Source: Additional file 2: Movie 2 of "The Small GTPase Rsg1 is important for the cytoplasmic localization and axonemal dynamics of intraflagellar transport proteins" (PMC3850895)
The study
The authors use living Xenopus laevis embryos (stage 26/27), whose epidermis contains multiciliated cells, each with dozens of motile cilia. They reduce the small GTPase Rsg1, a known binding partner of the planar cell polarity effector Fuz, by injecting a translation-blocking morpholino at the four-cell stage, and ask what Rsg1 does in cilia formation and in intraflagellar transport (IFT), the traffic of protein 'trains' along the axoneme.

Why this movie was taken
It is the Rsg1-knockdown movie, paired with a control movie of the same marker. It shows axonemes of a multiciliated cell expressing GFP-IFT20, a tagged member of the anterograde IFT-B complex; the signal, shown in grey, reports where IFT20 is. One panel, high-speed confocal imaging, one frame every 0.5 s, 20 frames, about 9.5 s in all; played at 5 frames per second. A clock is printed at lower right. Scale bar (lower left) 3 µm.

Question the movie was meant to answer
How is GFP-IFT20 distributed in the axonemes, and does it move along them, when Rsg1 is knocked down?

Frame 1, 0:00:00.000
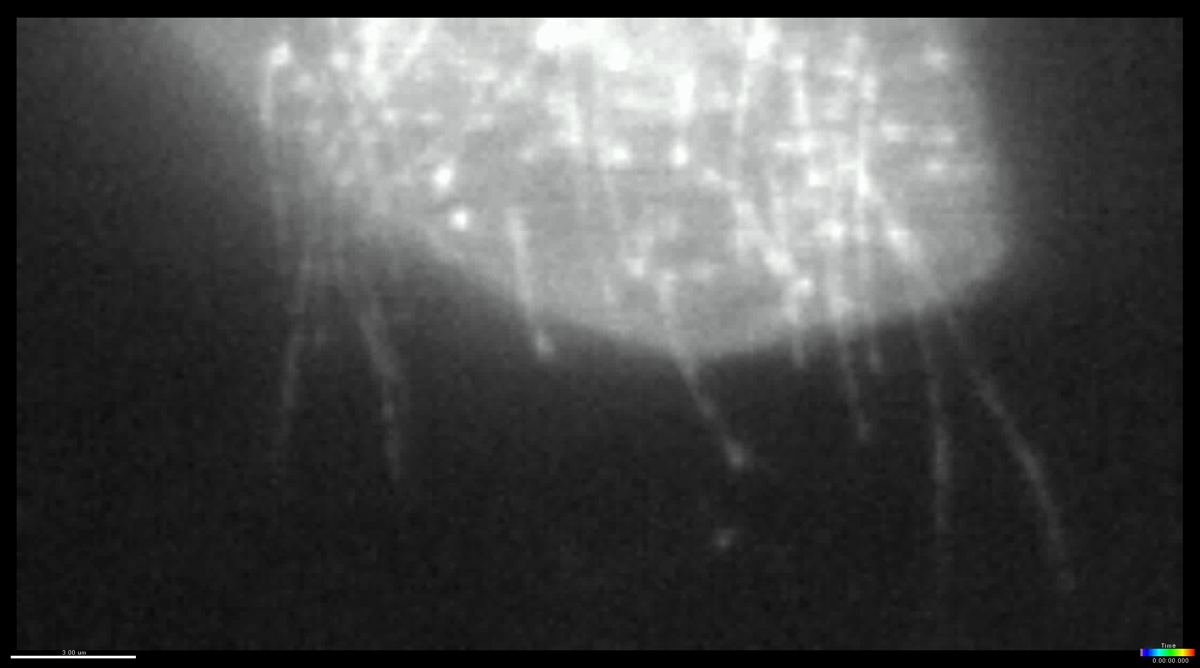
This multiciliated epidermal cell projects motile cilia, each a microtubule axoneme inside a membrane sheath growing from a basal body docked at the apical surface. Cilia make no protein themselves, so IFT trains supply them: in other systems, kinesin-2 carries trains to the tip and dynein-2 returns them. IFT20 belongs to IFT-B, the complex tied to anterograde transport, although IFT-B also travels back with the returning trains. Rsg1 binds Fuz, a planar cell polarity effector; the experiment asks whether depleting Rsg1 changes how IFT20 enters, occupies and moves along axonemes.

At time zero, the knockdown cell still has cilia, several reaching well past its edge, the longest by roughly 6–7 µm. GFP-IFT20 therefore enters axonemes despite the knockdown. Beyond the cell it forms mostly faint, uneven lines, with modest enrichment near some ends; an isolated spot is probably part of a cilium otherwise out of focus. Over the cell body, a strong diffuse pool and bright puncta dominate. The puncta could be IFT20 near basal bodies, Golgi-associated IFT20, or material in overlying cilia, which this view cannot separate. One frame cannot distinguish moving trains from stalled ones, and abnormal abundance can be judged only against the control.

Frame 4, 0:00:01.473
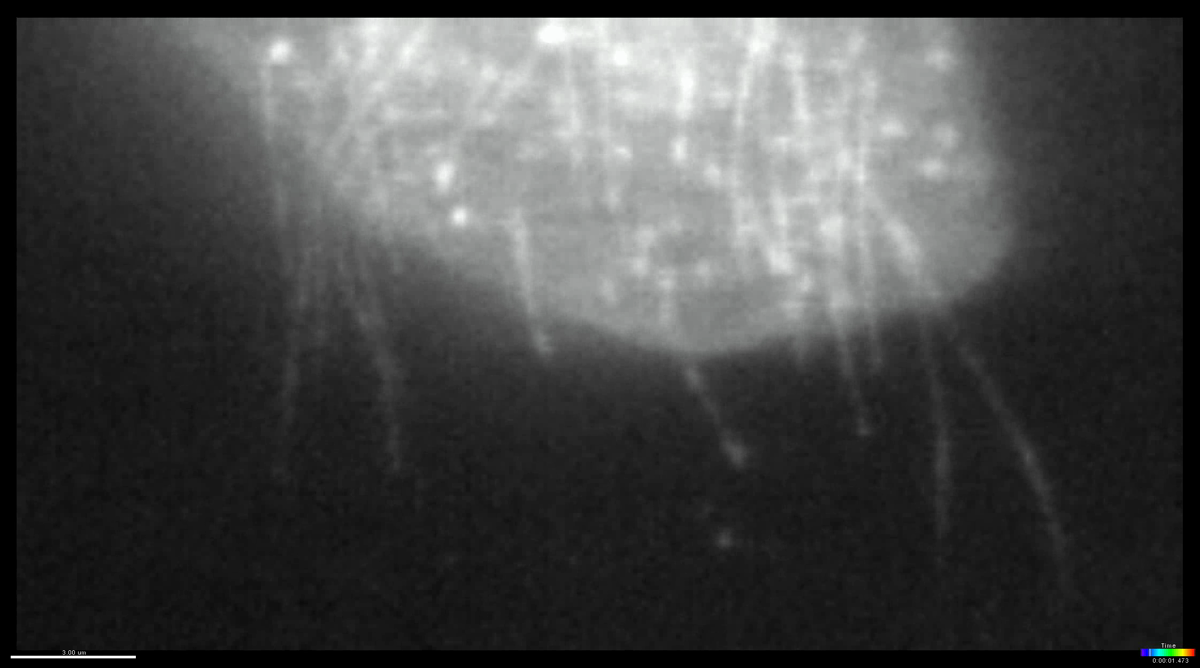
The knockdown cell keeps most of its GFP-IFT20 in place over these 1.5 s. Its axonemes barely shift, whereas freely beating multiciliated-cell cilia complete several strokes per second, so these cilia are probably stilled or restrained. Enrichments at several ends, including the central cilium's tip, stay put, and the brighter stretch far along the longest cilium intensifies briefly but stays within about 0.3 µm. IFT trains travel at about 0.4 µm/s in mammalian cells (PMC4171540) and 2–3 µm/s in Chlamydomonas (PMC5662288), so a train should cover at least 0.6 µm here. These patches look more like held or continually replenished IFT20.

The central cilium does change: its signal thins where it crosses the cell edge, leaving a brighter patch just beyond. This could be IFT20 redistributing, but the patch does not clearly advance, and a slight tilt out of focus would look similar. The isolated spot also persists, supporting an anchored structure such as a ciliary tip. Fainter moving trains could still escape detection, so transport is not excluded.

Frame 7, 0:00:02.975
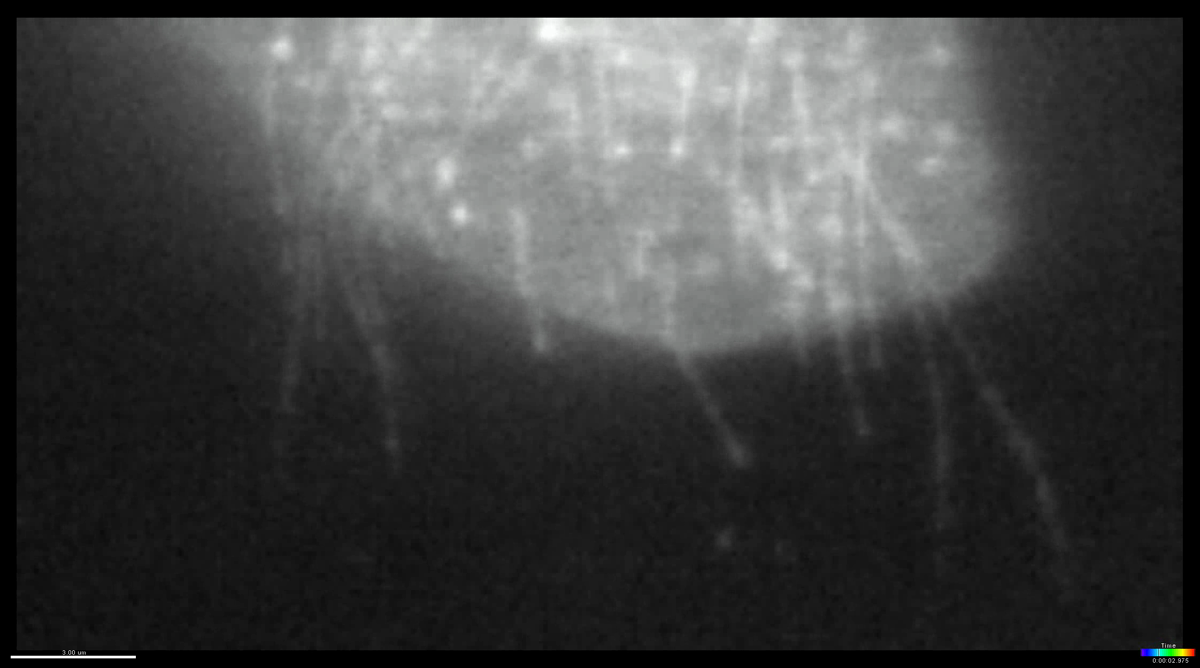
The knockdown cell still holds GFP-IFT20 along its axonemes, with no clear train travelling toward or away from a tip. In the central cilium, the patch just beyond the cell edge weakens over the next half-second and is gone within a second, leaving a fairly even line from edge to tip. No discrete peak advances as the patch disappears, so the earlier thinning was probably the axoneme tilting slightly out of focus, although IFT20 spreading or a train lost between samples remains possible. The modest tip enrichment persists.

The longest cilium loses the intensity of its bright distal stretch, whose centre eases about 0.3–0.4 µm toward the cell, too slowly and diffusely to count as one train. At the opposite flank, the ends of the two long cilia dim, which fits small changes in focus at least as well as IFT20 leaving; the inner one now shows a spot just short of its tip. Several bright puncta over the cell body keep their positions relative to the cell, suggesting anchored pools, perhaps basal bodies or tips of overlying cilia. Slow or dim transport is still not excluded.

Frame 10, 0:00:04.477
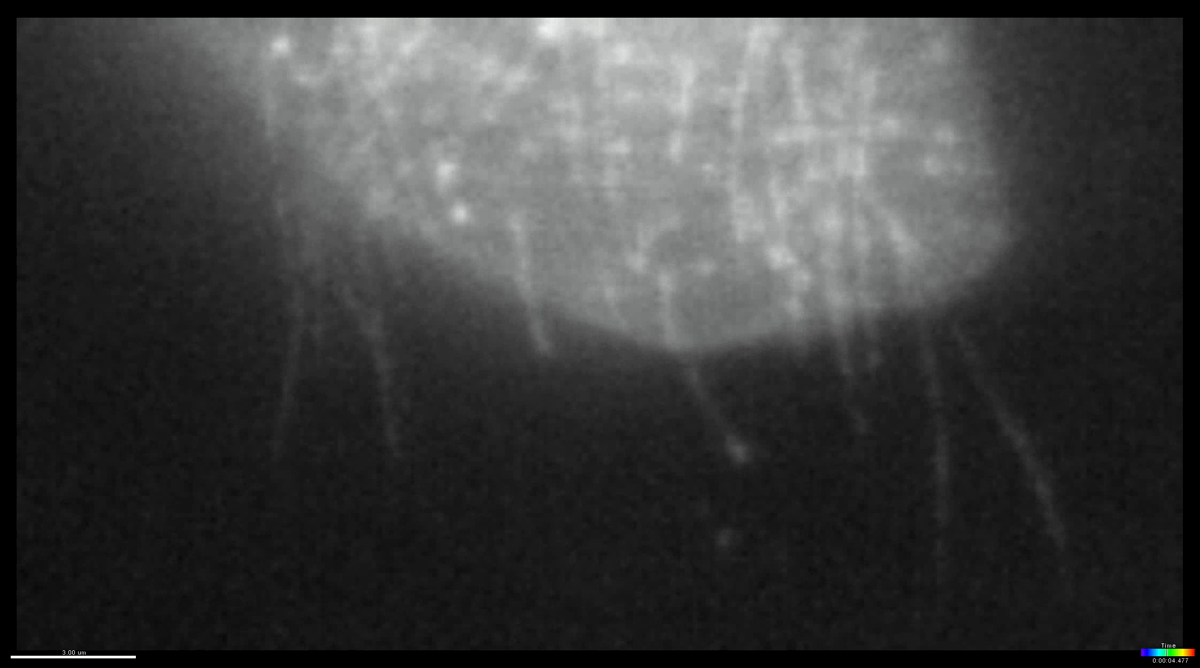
The knockdown cell now shows a more concentrated IFT20 pool at the tip of its central cilium: the end becomes more compact within half a second and is brightest at the end of the interval, while the shaft behind it looks thinner. In other systems, trains arriving at the tip are remodelled before dynein-2 returns them, resting there for about 2 s in Chlamydomonas (PMC5662288), so a tip pool grows if arrival outpaces departure. Here, though, no discrete peak travels up the shaft before the tip brightens, and the tip itself shifts slightly, so the end tilting into focus as the shaft leaves it is at least as likely.

Elsewhere IFT20 mostly stays put. The longest cilium keeps its brighter distal stretch while fading near the cell edge, and the isolated spot and paired puncta over the cell persist, supporting anchored pools. Two puncta at the ends of cilia overlying the cell dim without visibly moving away, so they give no clear sign of retrograde departure.

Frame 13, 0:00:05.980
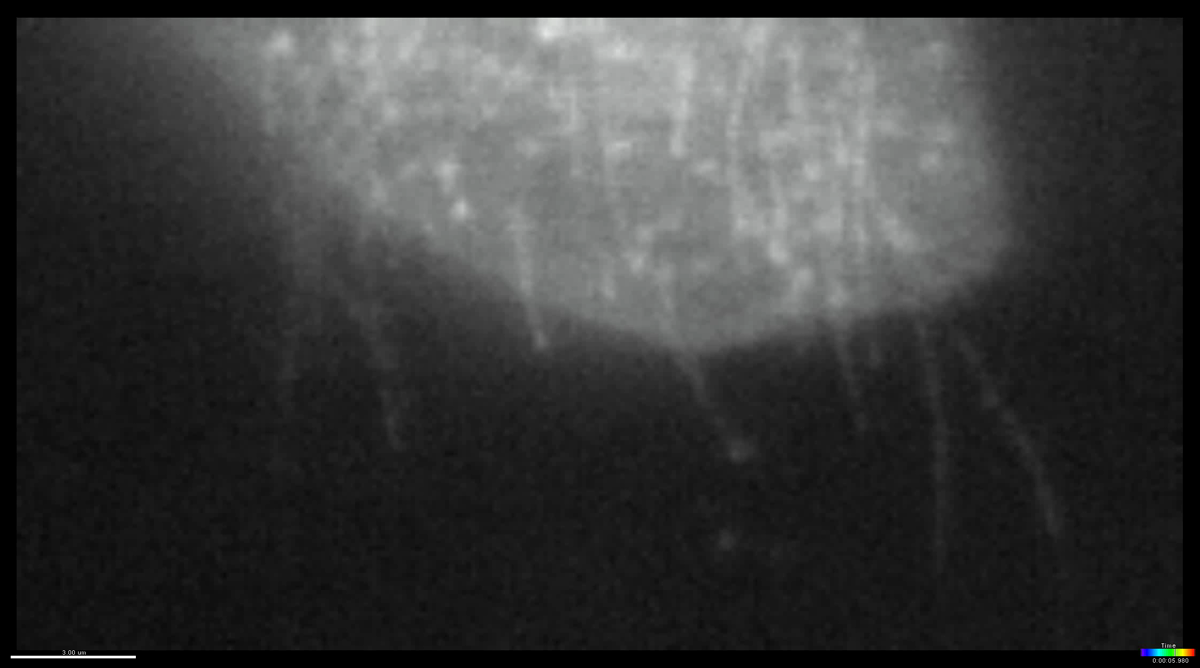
The knockdown cell still shows no fast IFT20 train, but a slow change begins at its flank. In the inner of the two long cilia opposite the longest one, a spot lies nearer the cell in each successive frame, by about 0.2–0.3 µm per second, while that cilium's end recedes less. Slow retrograde creep of IFT20 would produce this. A second faint strand joins at the spot, however, so it could instead mark two overlapping axonemes sliding across one another.

In the central cilium, the tip pool dims and spreads while the shaft just beyond the cell edge stands out more. Retrograde return could produce that pairing, but no peak travels down from the tip, and the shaft patch stays within about 0.3 µm of where it appears, close to where a patch sat earlier. A held pool or a segment tilting back into focus fits better. The fading tip also weakens the idea of steady accumulation there. The outer flank cilium dims briefly, again consistent with focus. The paired puncta over the cell and the isolated spot outside it persist, consistent with anchored pools. Dim or brief transport remains possible.

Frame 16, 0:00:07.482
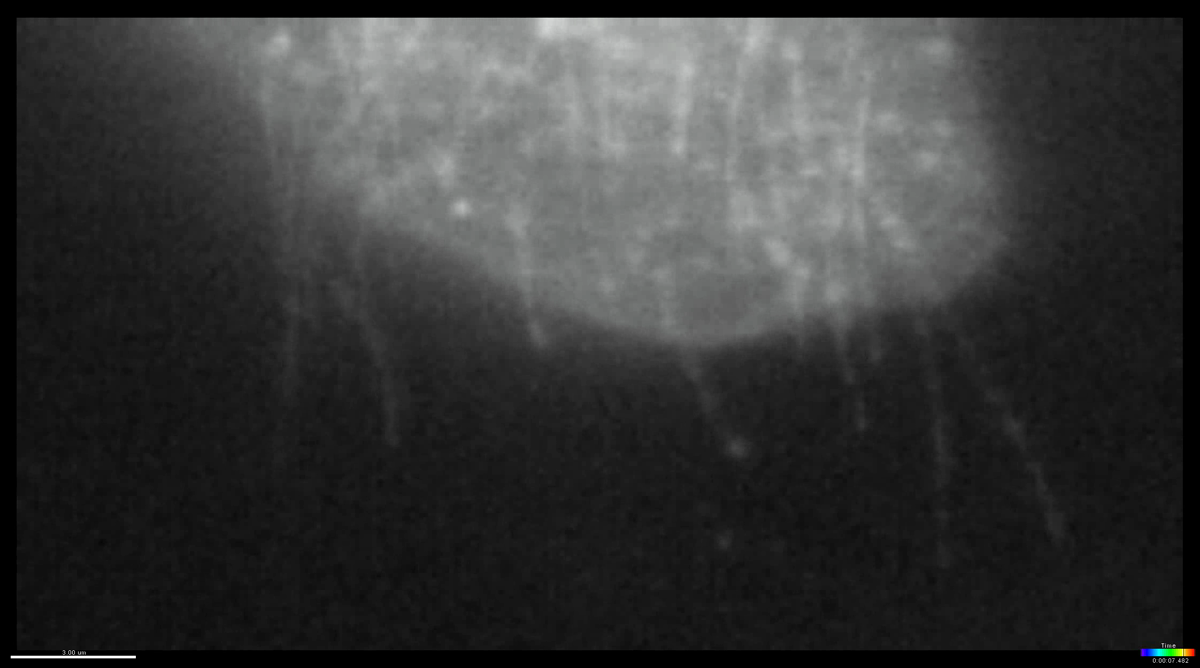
The knockdown cell moves IFT20 signal slowly toward the cell in one flank axoneme, while its other axonemes show no train that can be followed. In the inner flank cilium, the spot advances another 0.4 µm or so toward the cell in 1.5 s, about 0.25 µm/s, and the cilium's end moves only about 0.1 µm. The whole cell drifts the same way, but too little to account for this. Slow retrograde transport is therefore possible, although a sliding overlap between axonemes, or tilt, still fits.

The central cilium's tip becomes compact and bright again after its earlier dimming, but no peak climbs the shaft beforehand, and the shaft patch fades without travelling. That reversal argues against lasting loss by retrograde return; a small tilt through focus is the likelier cause. The longest cilium shows a clearer spot at its end. The long cilium beside it carries its mid-shaft patch somewhat nearer the cell than before, without a sharp peak to track. A shorter cilium breaks into a proximal stretch and a spot near its tip; this could be uneven loading or a segment leaving focus, since the spot does not advance. The lower of the paired puncta and the isolated spot, now fainter, stay in place.

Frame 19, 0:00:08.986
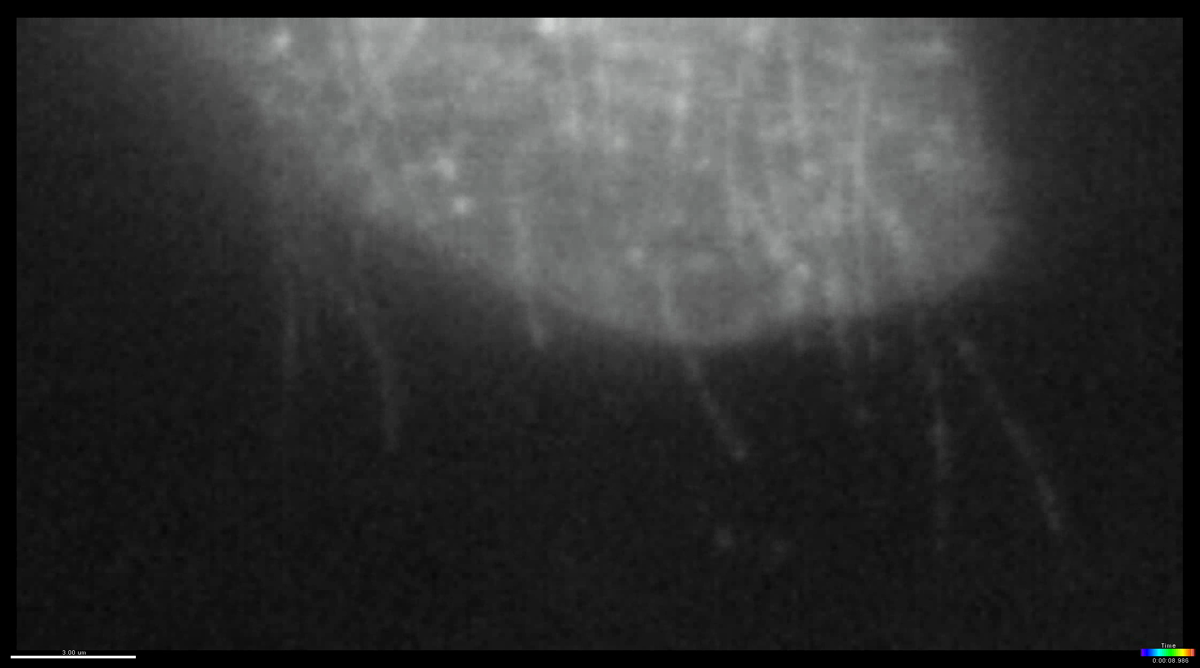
The knockdown cell continues one slow shift of IFT20 signal while most axonemes show no train. The spot in the inner flank cilium can be followed a further 0.4 µm or so toward the cell, so it has now travelled about 0.8 µm in 3 s at a nearly constant 0.25 µm/s, with the cilium's end almost fixed. Steady motion along the shaft suits slow retrograde IFT20, yet a crossing of two axonemes sliding past each other would also move steadily, and the marker cannot tell them apart.

The central cilium's tip loses its compact bright spot while its shaft becomes a more even line. No peak moves back from the tip, so this repeats the earlier reversal and again fits a tilting axoneme better than retrograde return. The longest cilium gains a spot just beyond the cell edge. A train entering there is possible, but the spot is distinct only at the last moment, so it has no measurable speed. The mid-shaft patch of the cilium beside it brightens and shifts by less than 0.2 µm, suggesting held IFT20 or focus change. A faint second spot beside the isolated one returns where it showed briefly before, so it is probably another cilium's tip passing in and out of focus.

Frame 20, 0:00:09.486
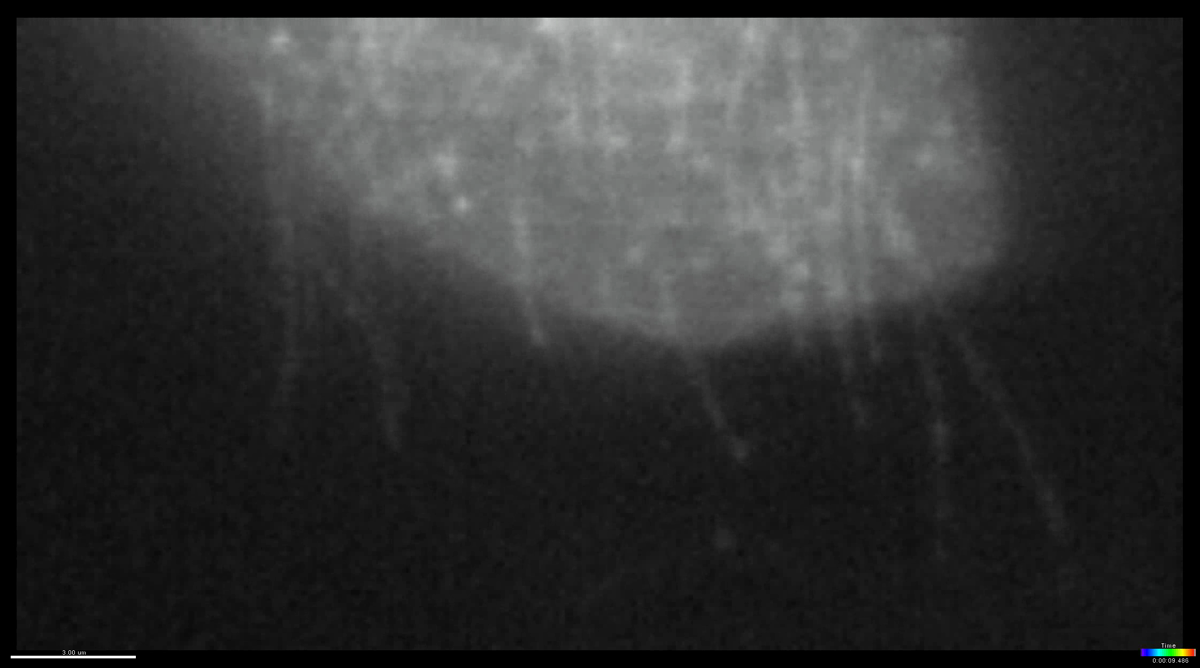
The knockdown cell ends the movie with IFT20 still spread along its axonemes and no fast train established. The spot that appeared just beyond the cell edge on the longest cilium gives way to a fainter, broader stretch reaching about 0.4 µm farther out. A train entering at 0.8 µm/s would shift that far in this half-second, so entry is not ruled out, but one step this close to the noise cannot show transport. The slowly shifting spot in the inner flank cilium is no longer distinct, so its movement cannot be followed further.

The cilium beside the longest one keeps its mid-shaft patch in place, as expected of held IFT20. Two shorter axonemes become easier to trace, while the faint second spot outside the cell disappears; cilia tilting through focus probably explain both. The central cilium's tip, the isolated spot and the paired puncta persist.

IFT20 therefore enters and remains in these axonemes. Apart from one slow, ambiguous shift toward the cell, this movie shows no clear processive movement. Dim trains could still be missed, and attributing the pattern to Rsg1 loss depends on comparison with control cells.

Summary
This Rsg1-knockdown multiciliated cell carries axonemes, several of which hold GFP-IFT20 for 6 µm or so beyond the cell edge. In other systems, kinesin-2 carries IFT trains to the tip and dynein-2 returns them. Here, from 0 to 9.5 s, IFT20 forms faint, uneven lines with modest enrichment at some tips, above a much stronger cell-body pool containing puncta. The cilia barely move, so they are probably stilled or restrained.

The central cilium's shaft evens out by 3.0 s. Its tip becomes compact from about 3.5 s, dims and spreads by 6.0 s, becomes compact again by 7.5 s, then weakens by 9.0 s, without a peak travelling to or from it; small focus changes probably explain this. One slow movement can be followed: in the inner long cilium at the flank opposite the longest one, a spot shifts about 1 µm toward the cell between roughly 5 and 9 s, near 0.25 µm/s. The whole cell slides only about 0.3 µm that way during the movie. Cell signal falls by about 40%, probably largely through bleaching, so dimming axonemes need not be losing IFT20.

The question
The movie shows clearly where IFT20 is: along axonemes in patches, at some tips, and abundantly in or over the cell body (0 and 3.0 s are clearest). For movement, I found no fast train that could be followed in either direction. The slow flank spot is the exception; it could be slow retrograde IFT20 or two axonemes sliding across one another. A spot near the base of the longest cilium at 9.0 s spreads outward by 9.5 s, but one step near the noise proves nothing.

The paired control, sampled at the same rate, shows what would be visible: discrete IFT20 peaks move in both directions, one running about 6 µm toward the cell in 8 s (roughly 0.7 µm/s). The contrast fits reduced or stalled transport after Rsg1 knockdown. Sampling alone does not explain it, since a train adding about three-quarters of the axoneme's mean signal should have been detectable in the two longest cilia. Dimmer trains could be missed, the two movies differ in contrast and background, and one cell each cannot establish cause.

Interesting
First, tip enrichment differs among cilia: the central cilium keeps a pool while others end faintly. It could reflect unequal turnaround or ciliary age, or simply focal depth. I am fairly sure of the difference, not its meaning. Volumetric imaging with a membrane marker, plus bleaching single tips to measure recovery, would test it.

Second, two bright puncta over the cell persist throughout and shift together with the cell, whereas the isolated spot outside stays put. The pair is therefore probably anchored to the cell, perhaps basal-body or Golgi pools (IFT20 occupies both in mammalian cells, PMC2602600), though overlying ciliary tips remain possible. I am moderately confident of anchoring, not identity; co-labelling with Centrin and a Golgi marker would help.

Third, the slow flank spot moves at about a third of the followed control train's speed. If it is IFT20, some retrograde movement survives the knockdown but is slowed. I am fairly confident of the shift and unsure of its cause; a second-colour axoneme marker would separate transport from crossing cilia. The lack of beating says less, because the control's cilia also hold still enough to follow, which points to mounting or anaesthesia rather than Rsg1 loss.

